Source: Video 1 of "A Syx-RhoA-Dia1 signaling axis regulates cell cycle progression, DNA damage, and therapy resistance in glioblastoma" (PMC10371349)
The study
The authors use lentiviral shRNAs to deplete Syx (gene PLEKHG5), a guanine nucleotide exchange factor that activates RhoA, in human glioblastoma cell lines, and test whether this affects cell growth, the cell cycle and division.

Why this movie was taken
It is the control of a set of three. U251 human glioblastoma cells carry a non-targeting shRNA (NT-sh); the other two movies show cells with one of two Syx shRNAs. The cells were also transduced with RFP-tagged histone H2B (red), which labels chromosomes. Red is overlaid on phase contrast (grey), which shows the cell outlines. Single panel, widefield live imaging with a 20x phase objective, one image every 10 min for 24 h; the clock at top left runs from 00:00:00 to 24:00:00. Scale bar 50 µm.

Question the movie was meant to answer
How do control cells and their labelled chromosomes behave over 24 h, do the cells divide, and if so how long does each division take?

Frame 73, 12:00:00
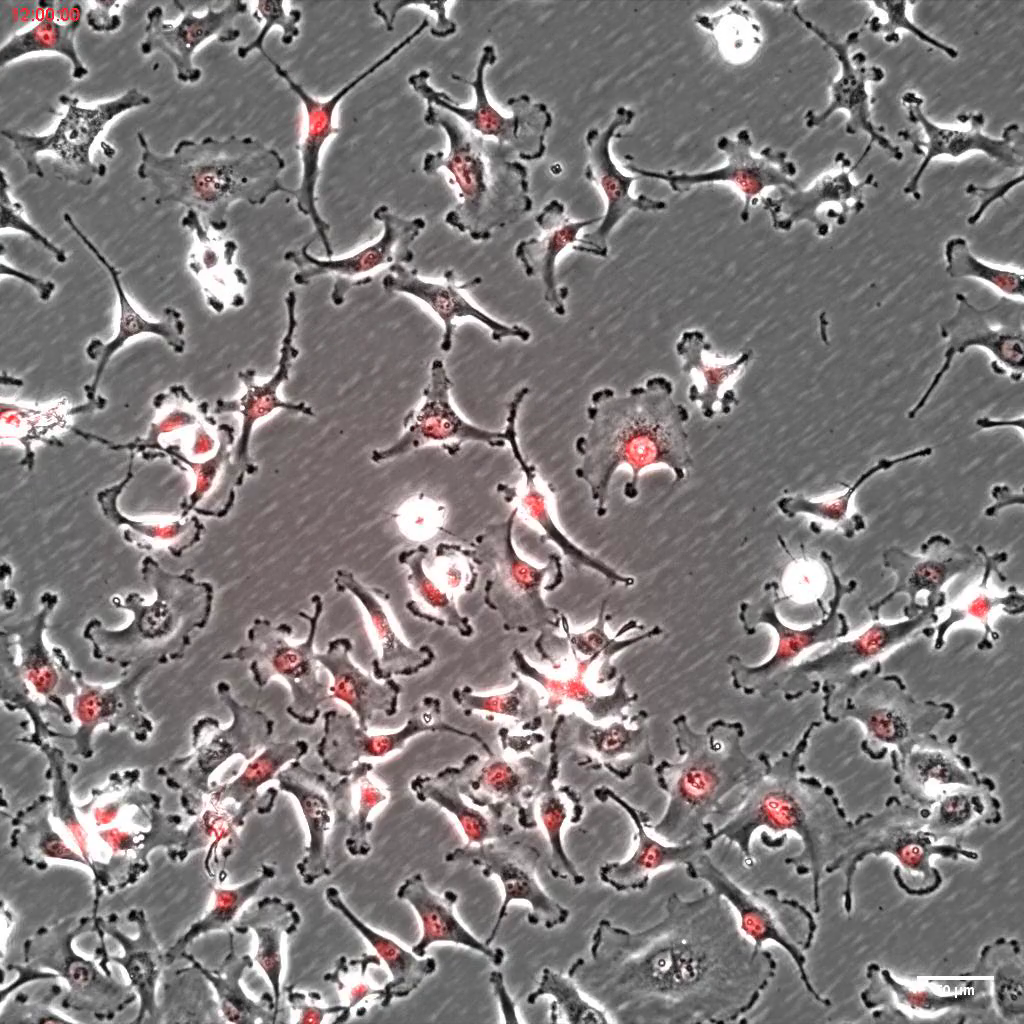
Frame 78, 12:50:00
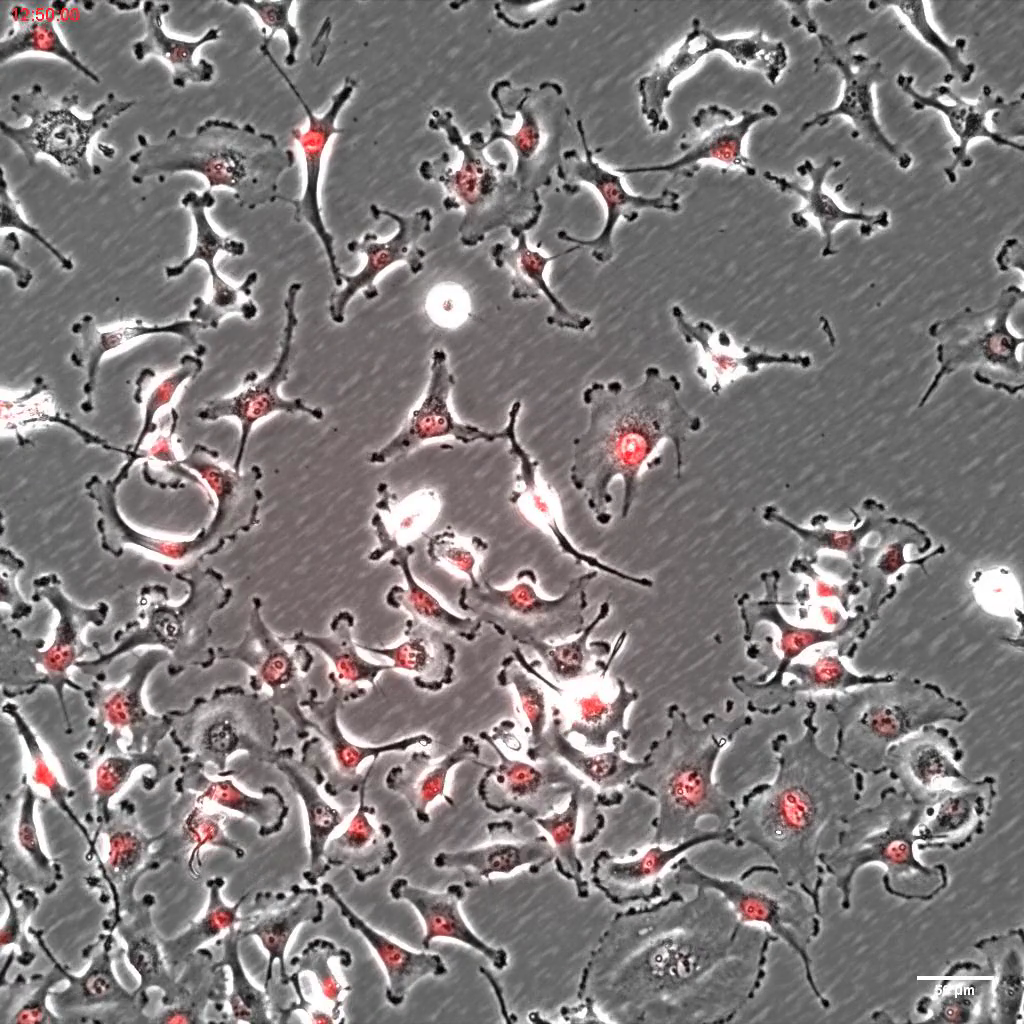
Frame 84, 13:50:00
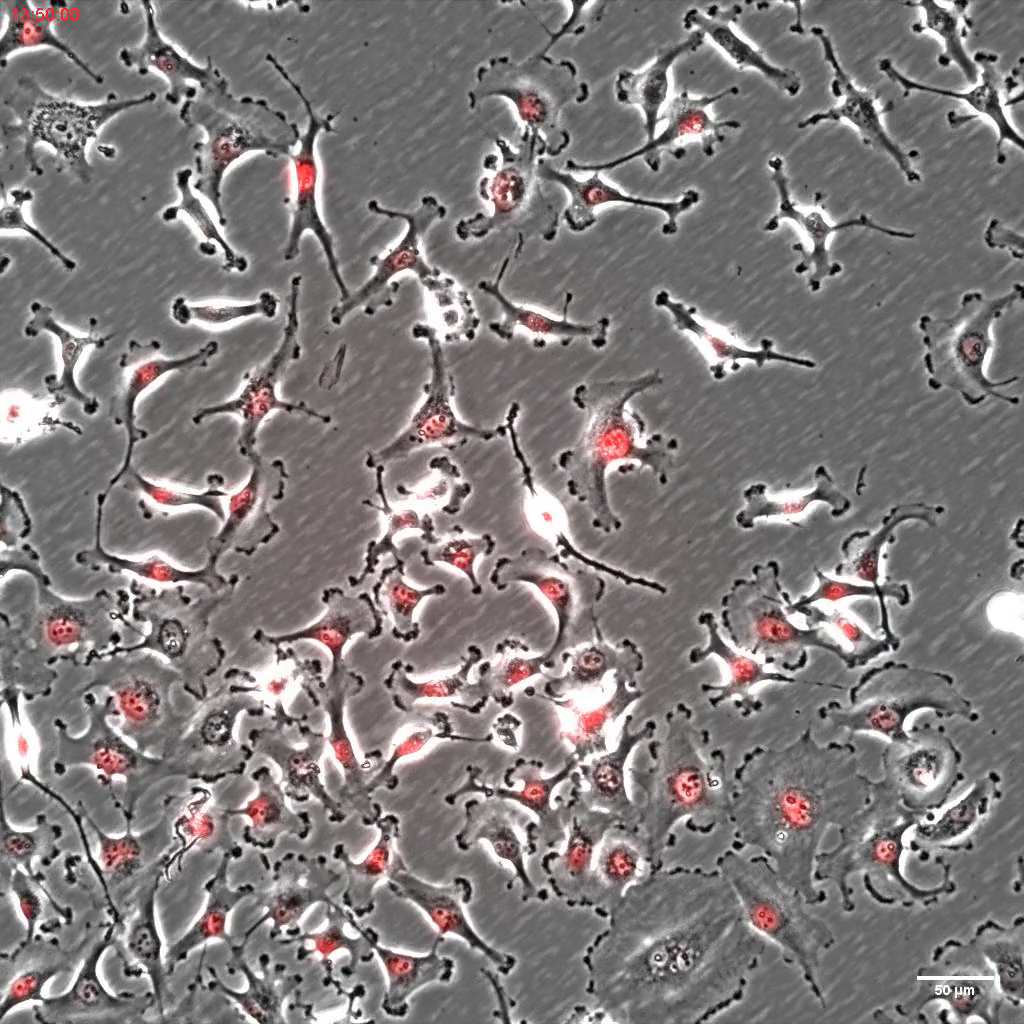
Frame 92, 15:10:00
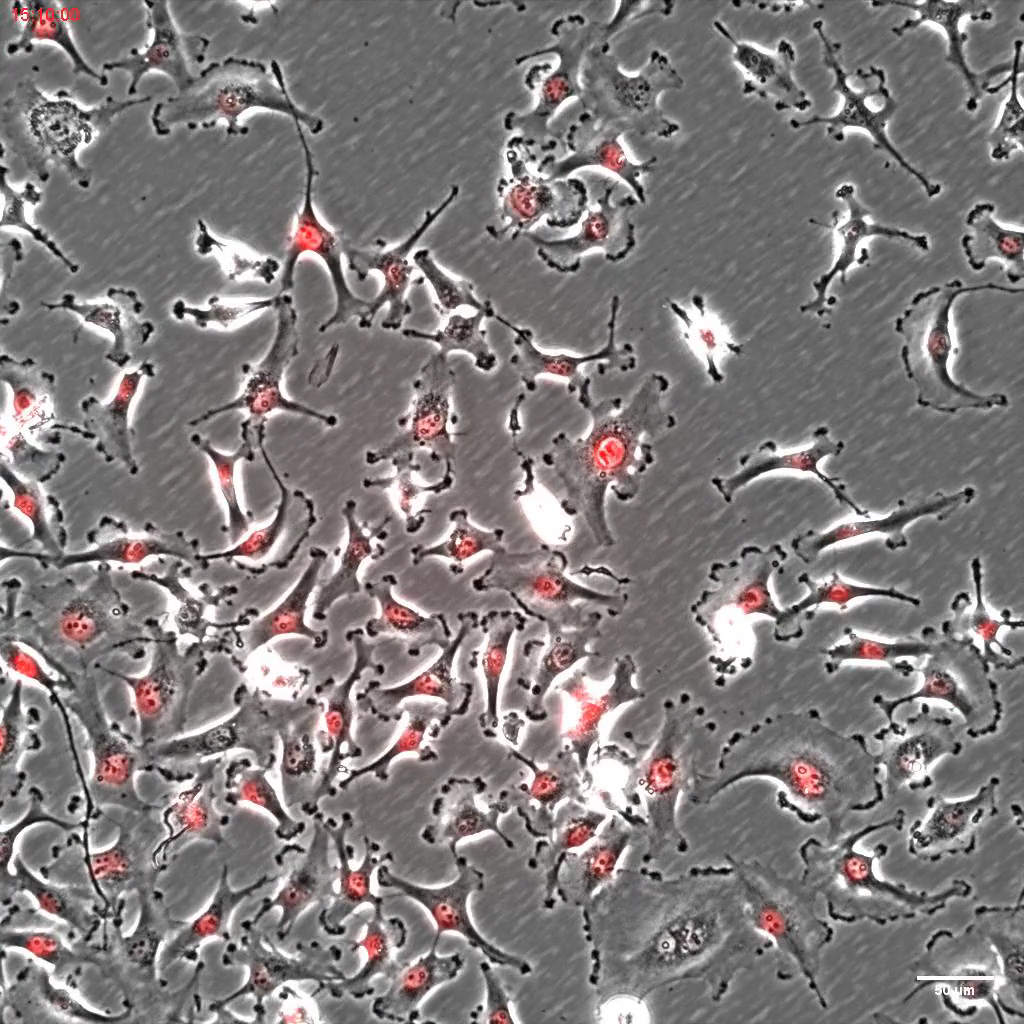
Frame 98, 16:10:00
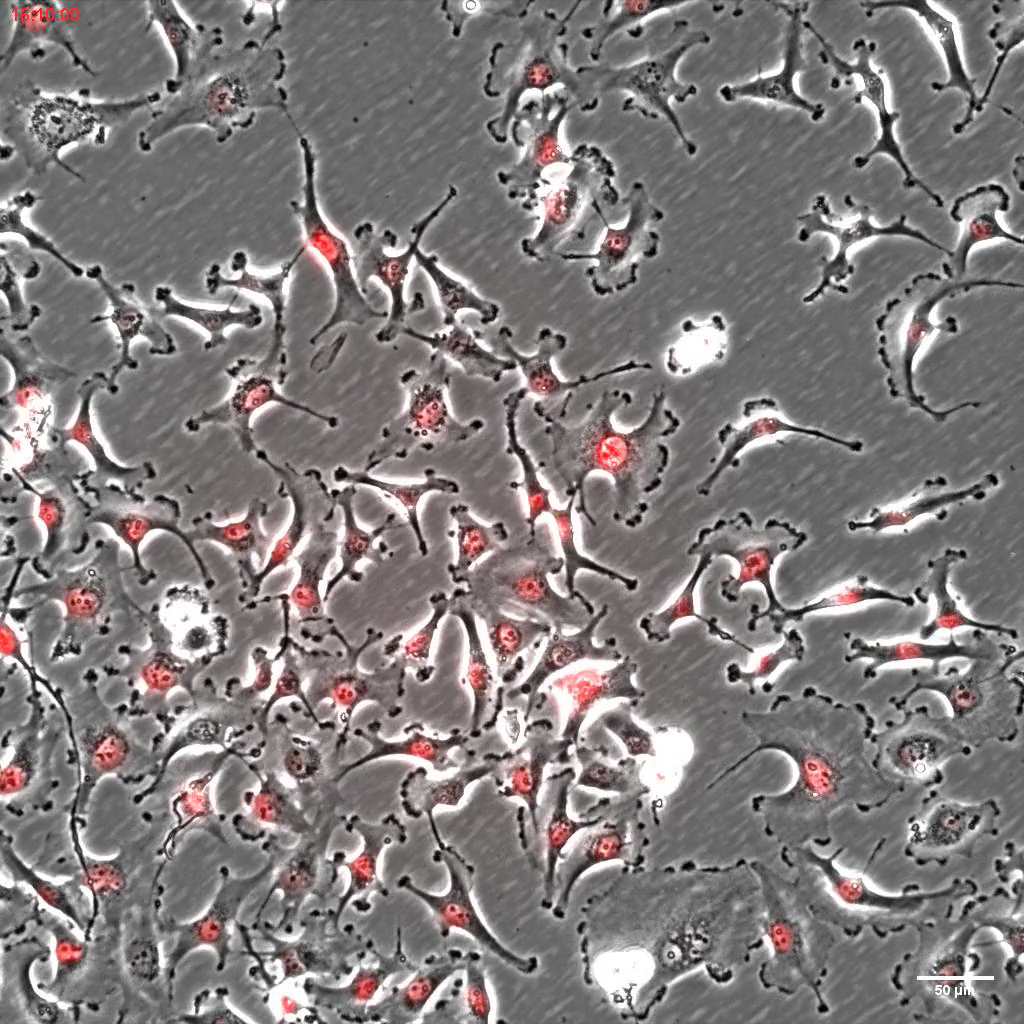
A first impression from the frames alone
A bipolar cell keeps its long processes through mitosis and its daughters inherit one each. Frames show: the body thickens from about 12:00, is fusiform at 13:50 and is a ball by 14:20 while both processes remain. A beaded strand and a dark terminal patch are still there when the body elongates at 15:10, then the daughters occupy both and stretch along the mother's axis. The body hardly shifts along the process before division. Known: radial glia can keep a process during mitosis, and retraction fibres can guide respreading. Inference: the elongated glioma shape is passed on through a retained adhesive scaffold. The terminal patch looks almost disconnected at 15:10, so whether it is reoccupied living cytoplasm or a substrate trail is open.

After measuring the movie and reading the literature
Dividing glioma cell leaves arms as beaded threads
One two-armed human glioblastoma cell (1 of 31 divisions viewed) rounded up to divide while its arms shrank to beaded threads, and each daughter then refilled or regrew an arm along the same line, although one of the two threads looked broken for 20-30 minutes.

First, what could not be tested: there is no membrane or adhesion label and no arm was cut. Whether the threads guide the daughters, or pass on cell shape, is therefore unknown.

What is seen concerns one cell among 31 divisions viewed in the control movie. A long, two-armed glioblastoma cell thickens to a spindle shape and becomes a true ball for 20-30 minutes (aspect ratio 1.03-1.06, frames 87-89). Its upper arm thins from about 5 to 2.4-3 pixels and becomes a beaded thread with a hollow bulb at the far end. It can be traced on one unchanged line in every frame, with pale gaps of 11 pixels or less; shifted control paths give gaps of 12-53. After chromosome separation a dark club pushes up from the cell pole, and by frame 95 the arm is whole. The body divides along its old axis and both daughters lie along it by frames 98-105.

The lower arm is weaker evidence. Its tip draws back about 20 µm and in frames 90-92 it looks broken, with gaps of 7-14 µm. A daughter's new process then meets the remnant and continues along it. Refilling through a thread too thin to see, and regrowth over a detached fragment, look the same here. 'One each' is therefore shown as final geometry, not as continuous inheritance.

The behaviour is occasional. Among eight divisions with long or several arms examined closely, three show reuse. Event 20 keeps a thread of about 55 µm through rounding, although its path also fades (46% dark) at frame 61. Event 25 withdraws to a bulb and regrows. Five do not: event 14 lost a long arm in about 10 minutes and left a detached bulb, events 5 and 11 did not refill theirs, event 54 ignored several threads, and event 28 retracted everything. The two Syx-depleted movies hold no comparable mother, so nothing follows about Syx.

The source paper reports only division success and duration; Figures 2 and 3 do not show it. The nearest paper describes radial glial processes thinning to varicosities in mitosis and rethickening afterwards (PMC5290330). Another states that retraction fibres carry a memory of shape and guide respreading (PMC7614879). Isomorphic division (PMC7619237) does not fit, because the body rounds.

Verdict: a real but single example, in a glioma line, of known behaviour. What is left as new is the two-armed geometry in this cell; cause and consequence are untested.

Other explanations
1. Full retraction, with new arms growing on the same axis by chance or because of the division axis. For: the lower arm breaks in frames 90-92, and 5 of 8 arm-bearing mothers did not reuse arms. Against: the upper thread is traceable in every frame. About 10% for the upper arm, about 50% for the lower arm.
2. Isomorphic division (rounding evaded). For: distal arms remain. Against: body aspect ratio 1.03-1.06 in frames 87-89. About 5-10%.
3. Radial-glia-like programme in a glioma cell. For: the upper arm's thinning, varicosities and re-expansion match. Against: no lineage information; ordinary retraction fibres suffice. About 10% as a cause.
4. A neighbour's process mistaken for the cell's own. A neighbour touches the upper arm until about frame 86, then separates while the thread stays joined to the ball. About 3%.
5. Artefact of splice, drift or display. Not supported. Phase halo does hide the junction at the cell edge.

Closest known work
Nearest: PMC5290330 (human neuroepithelial and radial glial cells, opened). In mitosis the radial glial basal process thins to varicosities without shortening, then rethickens and stays with one daughter. Nearly the same as the upper arm. Differs: tissue cells with one process; the other daughter regrows a fibre using the sister's as a guide.
PMC7614879 (Ras and mitotic adhesion, opened): retraction fibres persist, carry a memory of interphase shape, and daughters respread along them; Ras severs them and daughters then leave the footprint. Same mechanism; differs: MCF10A cells with many short fibres.
PMC7619237 (isomorphic division, opened): elongated cells in vivo keep protrusions and evade rounding; differs: here the body rounds.
PMC4872764 (opened): elongated division in 3D collagen, round on 2D; differs: confinement.
PMC4910015 and PMC6597755 (abstracts only): retraction fibres and spindle orientation.
Left as new: one descriptive example in a flat-cultured glioma line of two long arms at opposite poles each taken up by one daughter. No such report found in checks, which cover open titles and abstracts only.

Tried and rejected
Fixed-line dark-pixel fraction: one shifted control reached 0.63 because other cells crossed it, overlapping the signal (0.50-0.54 for the upper arm at frames 89-91), so this measure failed. It was replaced by minimum-cost paths with three shifted nulls; the second null still crosses a neighbour (up to 59% dark). Automatic round-cell detection gave duplicates and non-mitotic refractile cells; the 31 divisions are those viewed and scored by eye by one unblinded reader, so 1 of 31 and 3 of 8 are descriptions, not rates. Repeats tried and failed: events 54, 28, 5, 11 and 14. The idea that elongated shape is generally passed on is dropped.

